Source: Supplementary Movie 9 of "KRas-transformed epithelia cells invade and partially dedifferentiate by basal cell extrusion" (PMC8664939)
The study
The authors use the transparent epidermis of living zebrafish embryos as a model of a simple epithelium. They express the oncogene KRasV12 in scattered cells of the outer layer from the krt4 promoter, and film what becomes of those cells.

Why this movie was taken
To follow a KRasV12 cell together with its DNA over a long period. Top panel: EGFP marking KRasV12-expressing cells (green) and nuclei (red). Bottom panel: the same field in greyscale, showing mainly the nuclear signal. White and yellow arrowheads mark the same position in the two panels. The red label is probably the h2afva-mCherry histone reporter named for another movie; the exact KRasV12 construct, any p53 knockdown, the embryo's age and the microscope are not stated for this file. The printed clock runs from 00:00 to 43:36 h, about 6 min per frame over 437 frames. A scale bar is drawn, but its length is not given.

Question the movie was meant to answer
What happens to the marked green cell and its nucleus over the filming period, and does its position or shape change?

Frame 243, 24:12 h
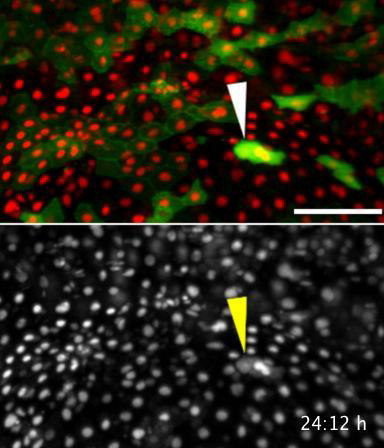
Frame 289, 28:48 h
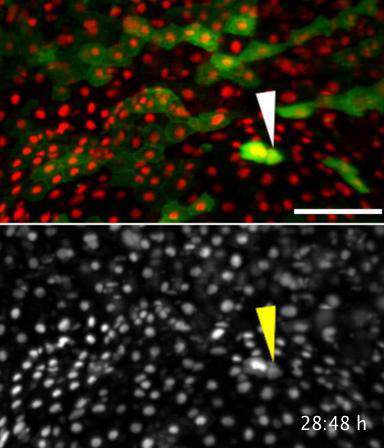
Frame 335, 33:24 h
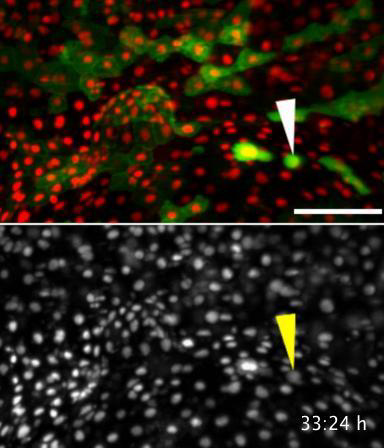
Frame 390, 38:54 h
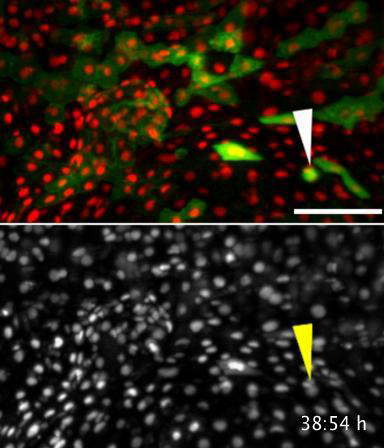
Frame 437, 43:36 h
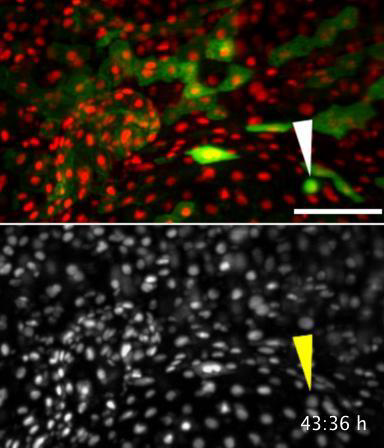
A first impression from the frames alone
A KRasV12 cell may pinch off a rounded, possibly anucleate EGFP body that stays intact for about 11 h. Seen: a dim tail at the end opposite the original contact rounds into a lobe, a neck stretches and breaks by about frame 320, and the free body stays smooth and EGFP-bright to the end. It contains only a haze in the histone channel, while the bright nuclei stay with the other part. No round cell is clearly seen crossing the partner, so the arrowhead may have changed object. Known: KRasV12 cells in this skin can shed apical membrane during basal extrusion. Inference: a cytoplast released sideways from a cell that itself survives would be a different event; the original cell with degraded chromatin is the main alternative.

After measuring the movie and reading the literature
Round body passes its neighbour, not pinched off
In the one event filmed, a round green body that seems to bud off a KRas-expressing fish skin cell is most likely the cell the authors were already following, which overlapped that neighbour in the flattened image and came out on its far side after much of its DNA-marker signal had faded.

Untested first: this is one event in one movie, projected to 2D. Depth, viability and the cause of nuclear fading cannot be tested here.

The question was whether a binucleate KRasV12 cell pinches off a nucleus-poor body, or whether that body is the cell already being followed. The visible object is real. A smooth EGFP sphere emerges on the partner's right around frames 288-292, is free by about 319-322 and stays round to the end. It has no discrete nucleus.

The proposed mechanism is not supported. The marked cell first overlaps the partner's left end around frame 186 and is visible there as a disc until about frame 260. On a path joining the entry and exit discs, excess signal was present in 30 of 30 frames in grey and 29 of 30 in green. The reversed path averaged near zero, and shuffled paths reached the observed mean in 0.2% of 600 trials in each channel. The left spot meanwhile fell from green 243/grey 119 to 187/54. Grey brightness matched before and after, 122 and 120, as did the excess over EGFP-only cytoplasm, 30 and 35. The partner's tail did not become the sphere: it persists, blunt, beside it.

Several measurements go the other way or do not help. Free peak finding was erratic and a straight-line ridge search failed. The body came out smaller and slightly dimmer than it went in. The partner's outline ended about one body-area smaller than the earlier union, which pinching would also predict. The path's small bow was chosen after viewing, and a path shifted by +30 frames was weakly positive in 27 of 30 grey frames. I put passage of the marked cell at about 90% and a cytoplast at about 6%.

The body looks nearly anucleate because the marked cell's nuclear excess had already fallen from about 98 (frames 150-184) to 30 (240-262). The rest is mostly EGFP bleed-through. Death, depth and histone turnover remain open. The paper cites this movie as showing that internalized cells do not die, and reviewers asked for an intact nucleus to be followed. The late part of this one movie does not clearly show one; that says nothing about other cells.

Figures 1-4 and Supplementary Fig. 2 contain no Movie 9 stills. None of four other movies shows a comparable event, but only two have nuclear labels and none is a matched test. The nearest opened result on splitting is vertical vSrc extrusion. Nothing new about pinching remains.

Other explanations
(1) Cytoplast pinched off the partner (about 6%). FOR: no discrete nucleus; partner-area drop; erratic free tracking; dimmer and smaller than the cell that entered. AGAINST: directed trail and loss of the left disc, equal grey and excess on both sides, persistent blunt tail with no thread.
(2) Marked cell taken up by or fused with the partner and later expelled (about 4%). FOR: about 10 h overlap, nuclear fading partly during it. AGAINST: EGFP not visibly quenched; disc outline distinct on the left until about frame 260. Not separable from passing over or under without z data.
(3) Separate question, cause of the nuclear fading: death or chromatin loss, depth or focus, histone turnover. Untested. Depth or bleaching alone fits less well because other nuclei's median went only from 144-158 to 125-131 after editing a mixed population while this cell's excess went from 98 to 30; but green was near saturation, so its stability is not firm evidence.

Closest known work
Nearest on identity: PMC8664939 (source, opened by passages): KRasV12 cell invades and migrates; same marked cell, nothing new left except the passage past a neighbour and the fading. Nearest on pinching off: PMC6224566 (opened by passages): vSrc cells in the early zebrafish outer layer split into a larger nucleated apical part and a basal part; it is vertical and at extrusion, not sideways hours later. PMC11042361 (opened by passages): tumour cells shed nucleus-free fragments under shear in microfluidic capillaries; different setting. Since pinching is not supported here, no new pinching result remains.

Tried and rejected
Straight-line ridge search in the edge kymograph: dominated by the partner's moving nuclei; best slopes were negative, so it failed. Partner area and summed green: drop fits both readings, ambiguous. Free per-frame maximum: erratic. Narrow-bin tail-versus-sphere comparison: dimmer bins about equal, only the brightest bin higher in the sphere, so the histone residue is small. Arrowhead as a track: appears interpolated. The pre-set path test with reversed, shuffled and shifted controls was kept. Not runnable: z tracking, photoconversion, DNA, mitochondrial and membrane-integrity staining. Literature searches returned no sideways cytoplast release in this skin, which is a limited search.

